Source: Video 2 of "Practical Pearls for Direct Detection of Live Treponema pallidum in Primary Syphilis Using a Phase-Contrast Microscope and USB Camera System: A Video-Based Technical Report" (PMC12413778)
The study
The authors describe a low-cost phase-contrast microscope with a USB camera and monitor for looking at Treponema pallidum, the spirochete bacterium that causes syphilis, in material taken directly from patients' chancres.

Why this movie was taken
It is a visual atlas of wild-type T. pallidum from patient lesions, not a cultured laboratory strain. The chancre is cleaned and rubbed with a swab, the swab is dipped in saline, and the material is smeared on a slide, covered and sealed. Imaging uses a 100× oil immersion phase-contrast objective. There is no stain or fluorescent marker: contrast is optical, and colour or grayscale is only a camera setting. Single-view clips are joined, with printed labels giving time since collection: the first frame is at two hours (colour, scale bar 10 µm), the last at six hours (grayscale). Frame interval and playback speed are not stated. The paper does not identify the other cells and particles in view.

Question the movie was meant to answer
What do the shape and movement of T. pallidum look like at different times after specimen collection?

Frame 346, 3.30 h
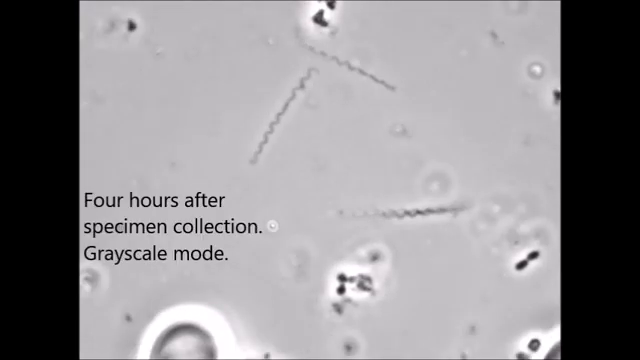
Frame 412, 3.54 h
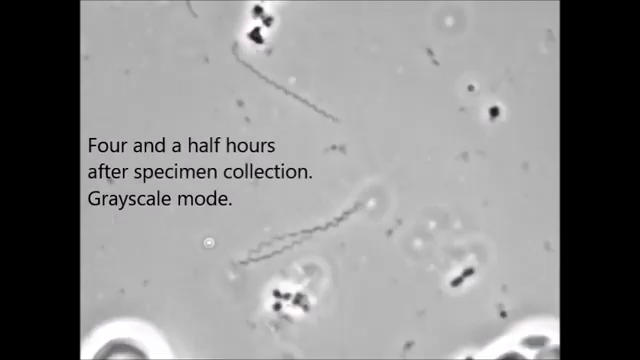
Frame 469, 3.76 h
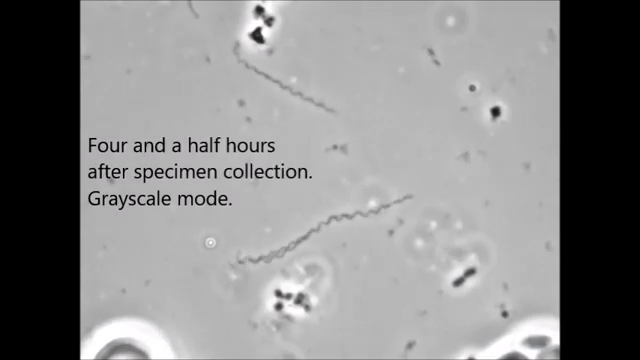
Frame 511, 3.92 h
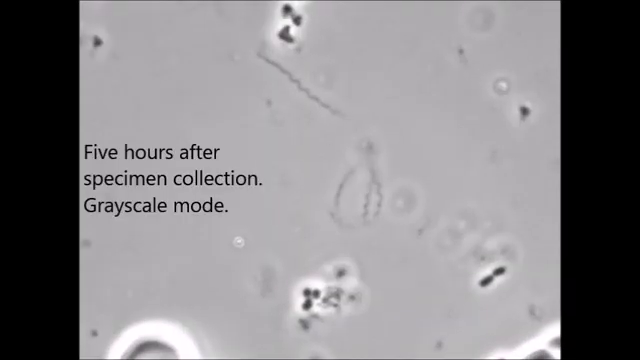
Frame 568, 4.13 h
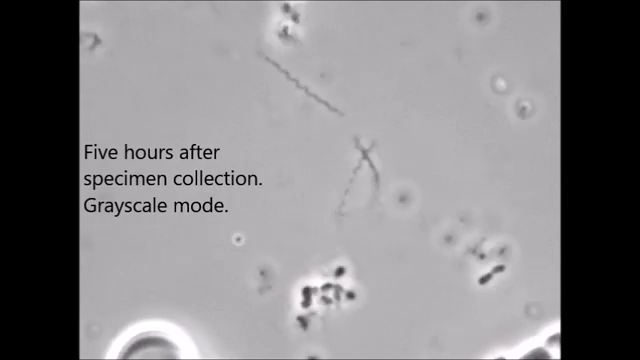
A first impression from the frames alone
Two treponemes zip together with nested waves and bend as one body. Seen: two parted wavy strands close progressively until only small loops remain. They become one darker line along the middle, then share an S-bend that deepens and flattens while nearby particles hold position. Inference: wave trains can lock in register, through steric interlocking, surface adhesion or flow coupling. If cells synchronise or brace each other this way, it could alter propulsion or drive aggregation. The background does not mention cell-cell pairing, although tangled clusters are described elsewhere (PMC6020297).

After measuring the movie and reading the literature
Two syphilis spirochetes close, reopen and close again
In one film clip, two syphilis bacteria already lying together draw close along part of their length, gape apart during a bend and close again; their waves come near to being in step only briefly, so they do not lock lastingly into one body.

The question is whether two syphilis spirochetes fall into step and become one mechanical body. The tests that would settle it, depth sections and killed or motor-inhibited pairs, do not exist for this film. What can be measured is one pair, in one clip, through one cycle.

In the four-and-a-half-hour clip (frames 401-508; cuts) two wavy strands do draw together. Over a 4.7 µm stretch the outer width shrinks from 13-14 px to 6.1 px at frame 463, against 4.5-5.5 px for a neighbouring single cell. The background shifts by no more than about 2 px, so this is not drift.

The closing then reverses. While the S-bend is at its deepest, about 11 px at frames 467-475, the strands part, reaching 11 px across by 479, and close again by 483. The left part therefore does not bend as one stiff body, though the right part looks like a single line.

The waves are mostly out of step. Outer edges differ by more than 90° in 31 of 49 sampled frames, against 0 of 49 for the single cell; 18 choices of threshold, wavelength and stretch give 26-31 of 49. One result goes the reader's way: as the strands close, the difference falls from 119° to 48° to 11°, and all 15 frames at 447-475 are at or below 90°. Strands merging below the optical limit would look the same. But at 483-507, equally close (7.4 against 7.5 px), they are 145° out of step with unequal wavelengths. If they come into register, it does not last.

Nor is it likely to be a first meeting. The four-, four-and-a-half- and five-hour clips share one field, with a Y-shaped double filament at four hours and an interlaced group at five. That these are the same cells is inferred.

A tempting extension fails. The pair's waves move 6-8° per two frames against 36-43° in the neighbour, but lone cells elsewhere move only 4-15°, and the source reports motility waning over these hours.

The best explanation is lasting contact or crossing of flexible, weakly motile cells, about 65%. Projection without contact remains open.

The source text and all three figures say and show nothing of pairs. Tangled clusters of 2 to 10 T. pallidum are already described (PMC6020297), and helices that bundle, slip and rejoin are modelled for flagella (PMC3747275). What is left is a single filmed example, from a patient, of a contact that opens and closes: a new case of a known kind, of modest interest.

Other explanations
Lasting contact is the best reading; the winding rival is a sub-case of it, so figures do not add to 100.
1) In-register locking or synchrony (the reader's): about 10%, brief if real. For: phase difference falls from 119° to 48° to 11° as the strands close (15 of 15 frames, 447-475, at or below 90°). Against: 463 is unresolved as two strands, 467-475 is reopening, and strands equally close at 483-507 are 145° out of step with unequal wavelengths.
2) Pure projection, cells at different depths: about 15%. For: focus changes, no z-stack. Against: grouping recurs in the field at three labelled times.
3) Two cells wound round each other: about 25%. For: regular loops and crossings. Against: a gap about 1 µm across opens; which strand lies on top is not resolved.
4) Daughters of a division still joined at one end: about 5%; no join resolved.
5) Splice, compression or label artefact producing the closing: about 5%. Label changes at 405, 411, 471 are mainly confined to text; the pair changes gradually.
6) Pairing stalls the waves: about 5%. For: pair 6-8° per two frames (431-459) against 36-43° in the adjacent cell. Against: lone cells in 3 other clips or views give 4-15°.

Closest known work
NEAREST: PMC6020297 (opened, passages): tangled clusters of 2 to 10 T. pallidum in culture, common also in rabbit extracts. Same: tangled cells of this species, pairs included. Different: cultured Nichols strain, dark-field; the passages read describe no opening and closing. Left as new: one filmed pair from a patient that closes, reopens and recloses, with wave phases measured.
PMC3747275 (opened, passages): simulated helices bundle, lag in phase, slip, leave and rejoin. Same kind of sequence; different object (flagella on one body, motor-driven).
PMC7242426 (opened, passages): close parallel helices count as tangled when phase difference exceeds 2 arcsin(d/2r). Same geometry; flagellar theory, and d and r were not measured well enough here to apply it.
PMC13720188 (opened, passages): live T. pallidum crawling and polar attachment to host cells; no pairing in the passages seen.
PMC5908526 (abstract only): sperm collective dynamics.
The 8 searches found no time-resolved T. pallidum pair; older dark-field papers are not covered.

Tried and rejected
Two-path tracing followed one strand twice, discarded. First neighbour control was misplaced, discarded, redone. Sliding of one cell past the other: rejected, the end refocused. Pair-specific stalling: seen against the neighbour, not against lone cells (its five-hour fit caught a 16 px fragment and is ignored, and the script stopped before the remaining cells). Dependence on threshold, wavelength or stretch: checked in 18 settings for the pair, phase result stands. Absolute widths do depend on threshold (463-475: 7.0-8.2 px).

